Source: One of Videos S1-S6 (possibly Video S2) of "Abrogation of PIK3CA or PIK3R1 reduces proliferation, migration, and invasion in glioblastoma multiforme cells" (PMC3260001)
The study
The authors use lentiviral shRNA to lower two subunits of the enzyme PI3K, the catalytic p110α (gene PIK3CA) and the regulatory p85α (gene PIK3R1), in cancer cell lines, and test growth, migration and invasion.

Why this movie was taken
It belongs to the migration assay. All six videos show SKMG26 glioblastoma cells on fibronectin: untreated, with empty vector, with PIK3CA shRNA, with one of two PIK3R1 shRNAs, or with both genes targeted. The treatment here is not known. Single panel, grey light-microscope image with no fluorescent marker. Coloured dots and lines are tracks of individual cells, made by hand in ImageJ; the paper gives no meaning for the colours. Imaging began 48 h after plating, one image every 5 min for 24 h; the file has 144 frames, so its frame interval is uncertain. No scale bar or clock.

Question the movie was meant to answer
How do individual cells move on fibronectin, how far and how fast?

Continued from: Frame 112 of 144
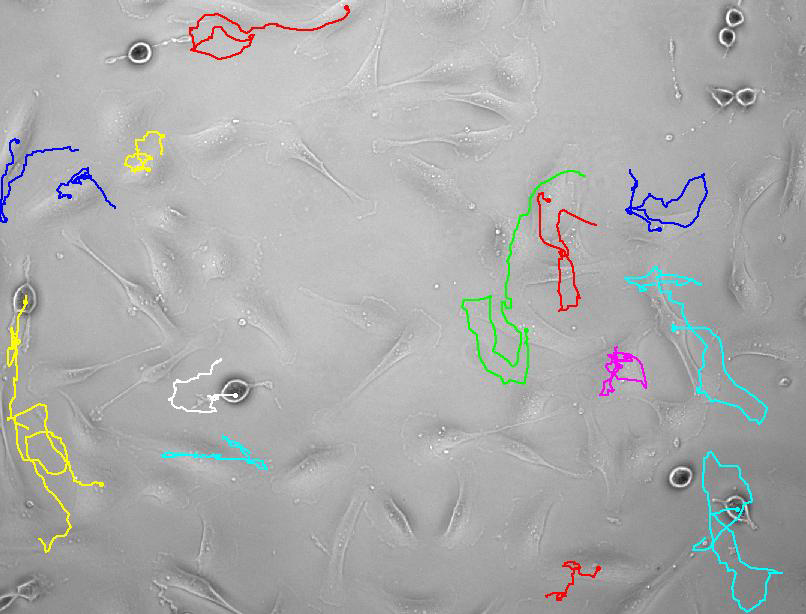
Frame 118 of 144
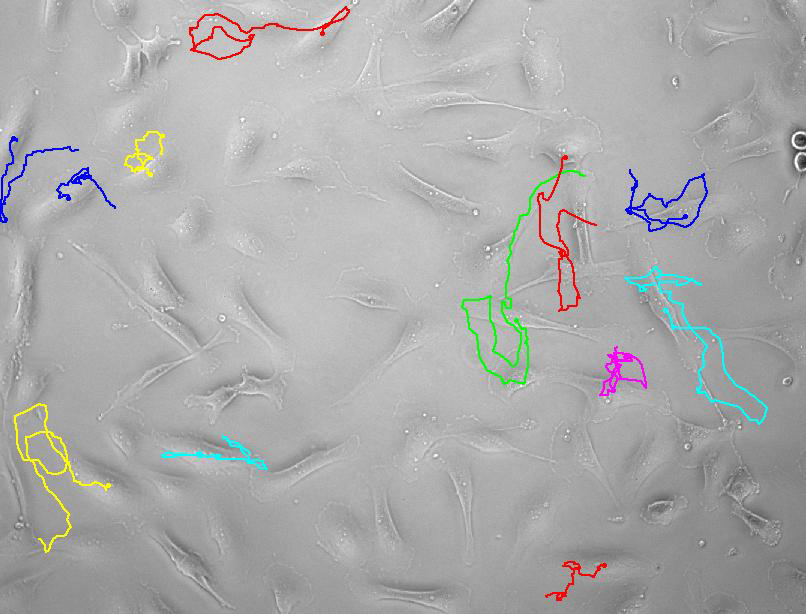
All five rounded glioblastoma cells were in mitosis, and none died. One of the two tracked lower-right cells cleaves by frame 113, and the other four, including the untracked upper-left cell, by 115. Respreading starts almost at once, as expected when daughters rebuild adhesions after mitosis. In the close-up, the left pair cleaves along its beaded fibres and by 118 forms one long, flat file on that line. The other pair divides about 35° off its fibres, yet by 118 its ruffled daughters have swung toward the fibre axis. Retained adhesions may therefore guide respreading more reliably than the division plane. The first lower-right pair spreads unevenly, one daughter staying compact while its sister flattens. Two joined spheres at the right border by 118 are probably another division.

Among crawlers, a central tracked cell breaks from its pause and runs upward, with a broad margin at 118, suggesting renewed front polarity. The once-straight top cell doubles back, so its persistence was also temporary.

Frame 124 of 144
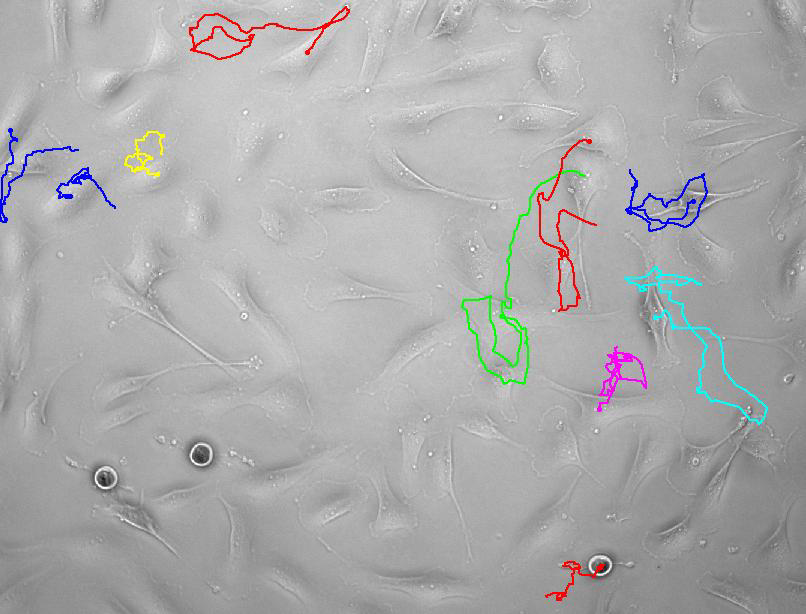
Three more tracked glioblastoma cells leave the crawling state, probably for mitosis. In the close-up, both tracked cells are still flat at frame 121, contract with angular outlines at 122, and are smooth spheres by 123. The lower-border cell follows the same course, pulled into a refractile spindle at 122 and round by 124. All leave beaded retraction fibres, which fits cortical tension rising while most adhesions are dismantled and a few hold. None has cleaved, though the two close-up tracks have already been dropped. One of these cells had long shuttled along a single axis, so a cell with little net displacement can still be cycling.

The ruffled daughters in the close-up flatten into a broad, thin sheet by 120–121. The right-border pair loses its refractile shape by about 120, consistent with respreading, but the edge hides the outcome.

The central crawler continues upward behind its broad margin, supporting renewed front polarity, while the top cell keeps heading back from its turning point.

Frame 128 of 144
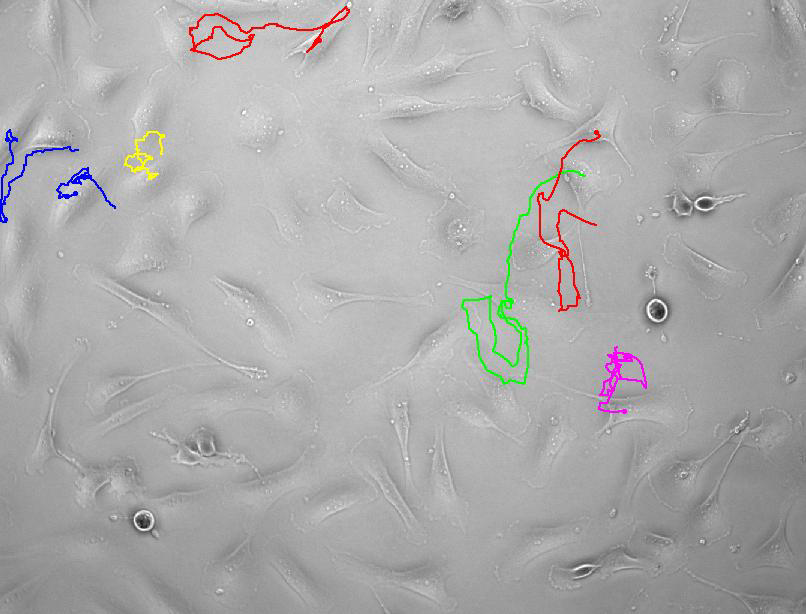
The three rounded glioblastoma cells were in mitosis. The left and lower-border cells cleave by frame 125, and their neighbour elongates then and is two bodies by 126. By 128 the left pair is ragged and flat, and the lower-border daughters stretch along their fibre line, so adhesion returns within a few frames.

In the close-up, a tracked cell is still flat at 124, a sphere at 125, and two daughters at 127, split along its beaded fibres. By 128 one elongates along the retained fibre while its sister spreads at an angle. This pace again favours roughly 10 minutes per frame. The tracked spindle below it rounds more gradually, drawing in its processes from 125 to become a sphere at 128, and an untracked lower-left spindle rounds by 126. Both are probably entering mitosis, but neither has cleaved.

Among crawlers, the upward-moving central cell slows as its broad margin becomes angular with a long process, suggesting its single front is weakening. The top cell reverses again.

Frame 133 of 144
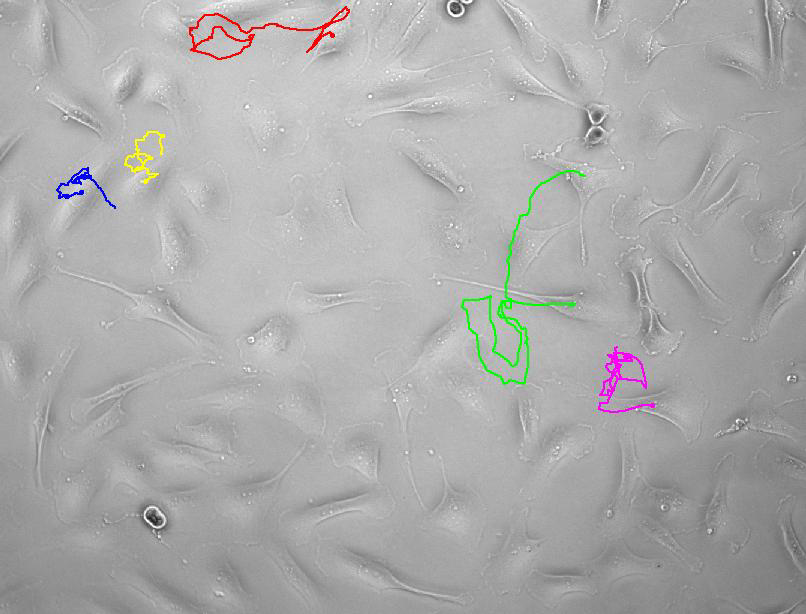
Mitosis claims the upward-running central glioblastoma cell: still angular and flat at frame 128, it contracts at 129, is a sphere by 130 and two daughters by 132, leaving beaded retraction fibres. The weakening front I described last time was therefore probably early mitotic entry rather than a simple loss of polarity. The gradually rounded tracked cell below it furrows at 129 and splits by 130. Its daughters stretch along the old fibre axis, and by 133 each spreads a ruffled fan at its outer end around a narrow waist, again fitting respreading on retained adhesions. The lower-left sphere begins to elongate only at 133, so it stays round longer than its neighbours, perhaps because chromosome alignment took longer.

Among crawlers, a stalled tracked cell near the centre now runs nearly straight, with a lamella ahead and a long tail behind, as expected when one front dominates. The lower-right looping cell also heads outward, while the top cell inches back and one left-border track ends at the edge.

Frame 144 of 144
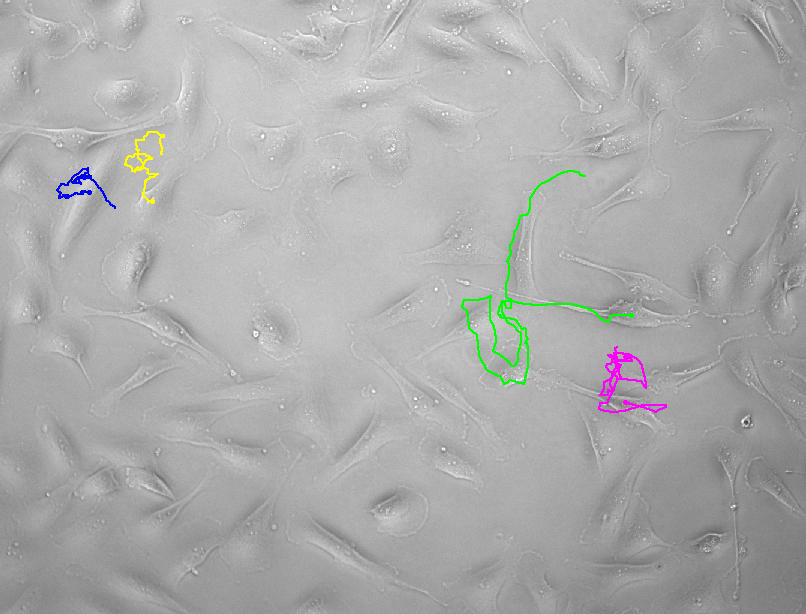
The glioblastoma cells keep dividing to the end, which removes another migration record. The top tracked cell, inching back until then, is a sphere by frame 137 and two daughters by 140, and they are flattening by 142; a right-border cell is round by 139, splits along its retraction fibres into two spheres at 141, and its daughters start to flatten at 142. In the close-up, the slow lower-left sphere has cleaved by 134. One daughter spreads by 137 while its sister stays round until about 139, yet both are flat by 144, so respreading was delayed rather than blocked.

Among crawlers, the central cell still advances with its long tail stretched behind, while the lower-right cell reverses by 140–144. In the close-up, a spindle withdraws its long upper process by 137, broadens, then re-elongates around the same lower foothold, so shape change alone does not relocate it.

Only four tracks remain, so full-length tracks favour cells that neither divided nor left. Path length and net displacement need reading with that bias, and the treatment cannot be inferred.

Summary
SKMG26 cells alternate between crawling on fibronectin and dividing. Crawlers advance when one lamella dominates and the rear lets go, and they turn or collapse when fronts compete or the tail holds. This fits actin-driven protrusion coupled to myosin-driven retraction, although neither protein was labelled. PI3K commonly biases this cycle, but its status here is unknown.

By frame 45 some cells had run fairly straight while others looped or reversed. By frame 80 several had doubled back, so persistence was temporary. Mitosis recurred from frame 4 to the end, most densely around frames 57–92 and 107–132. Cells rounded, left beaded retraction fibres, cleaved and usually respread within a few frames; a few daughters lagged behind their sisters but still flattened. No tracked cell clearly died, and the field was visibly more crowded by frame 144.

At the stated 5 minutes per frame the file spans 12 h. Rounding to cleavage usually took two to four frames, and about eight in two slow cells (69–77, 126–134). The usual pace fits roughly 10 minutes per frame better, giving the full 24 h. The five companion videos also hold 144 frames each, so the series was probably exported the same way.

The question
Partly answered. Cells move individually and intermittently, with frequent turns. Frames 45, 80 and 118 show the range, from straight runs to tight loops and back-and-forth shuttling. At frame 144, three of the four remaining cells lie within about one cell length of their starts, roughly two and a half mitotic-sphere diameters. The central cell lies about three times as far away, roughly seven sphere diameters, after a path about five times its net displacement.

Absolute distance and speed cannot be given without a scale bar and a certain frame interval. About 46 cells were marked at frame 1. Most tracks ended early, many at division and some at the border, so full-length tracks are a biased sample. One unidentified condition cannot show the effect of PI3K subunits, and the companion videos, also unlabelled and starting with fewer cells, do not supply a known control.

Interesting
1. Daughters often respread along the mother's retraction fibres (frames 30–38, 44–53, 129–133). Of about 25 divisions with readable fibres, roughly two thirds cleaved within about 25° of them; the rest were some 30–80° off, and two oblique pairs swung toward the fibres (60–64, 115–118). Other work treats such fibres as a memory of the mother's shape (PMC7614879). I am fairly confident of the association but not the cause. Cutting fibres by laser, or using micropatterned fibronectin, would test it.

2. Daughters crawl apart with opposed lamellae while a thin strand joins them (frames 46–49, 99–103). I am moderately sure of the stretching and unsure of severing: thin strands can escape detection, and in HeLa cells bridge tension delays abscission (PMC9730121). Labelled tubulin and ESCRT-III, with myosin inhibited after furrowing, would test it.

3. Some crawlers return alongside their earlier paths or shuttle on one axis (frames 72–80, 118). Cells may follow altered or deposited matrix, or simply reverse a stable spindle axis. My confidence is low, as chance and crowding could suffice. Comparing tracks with randomised turns, and imaging labelled fibronectin, would separate these.

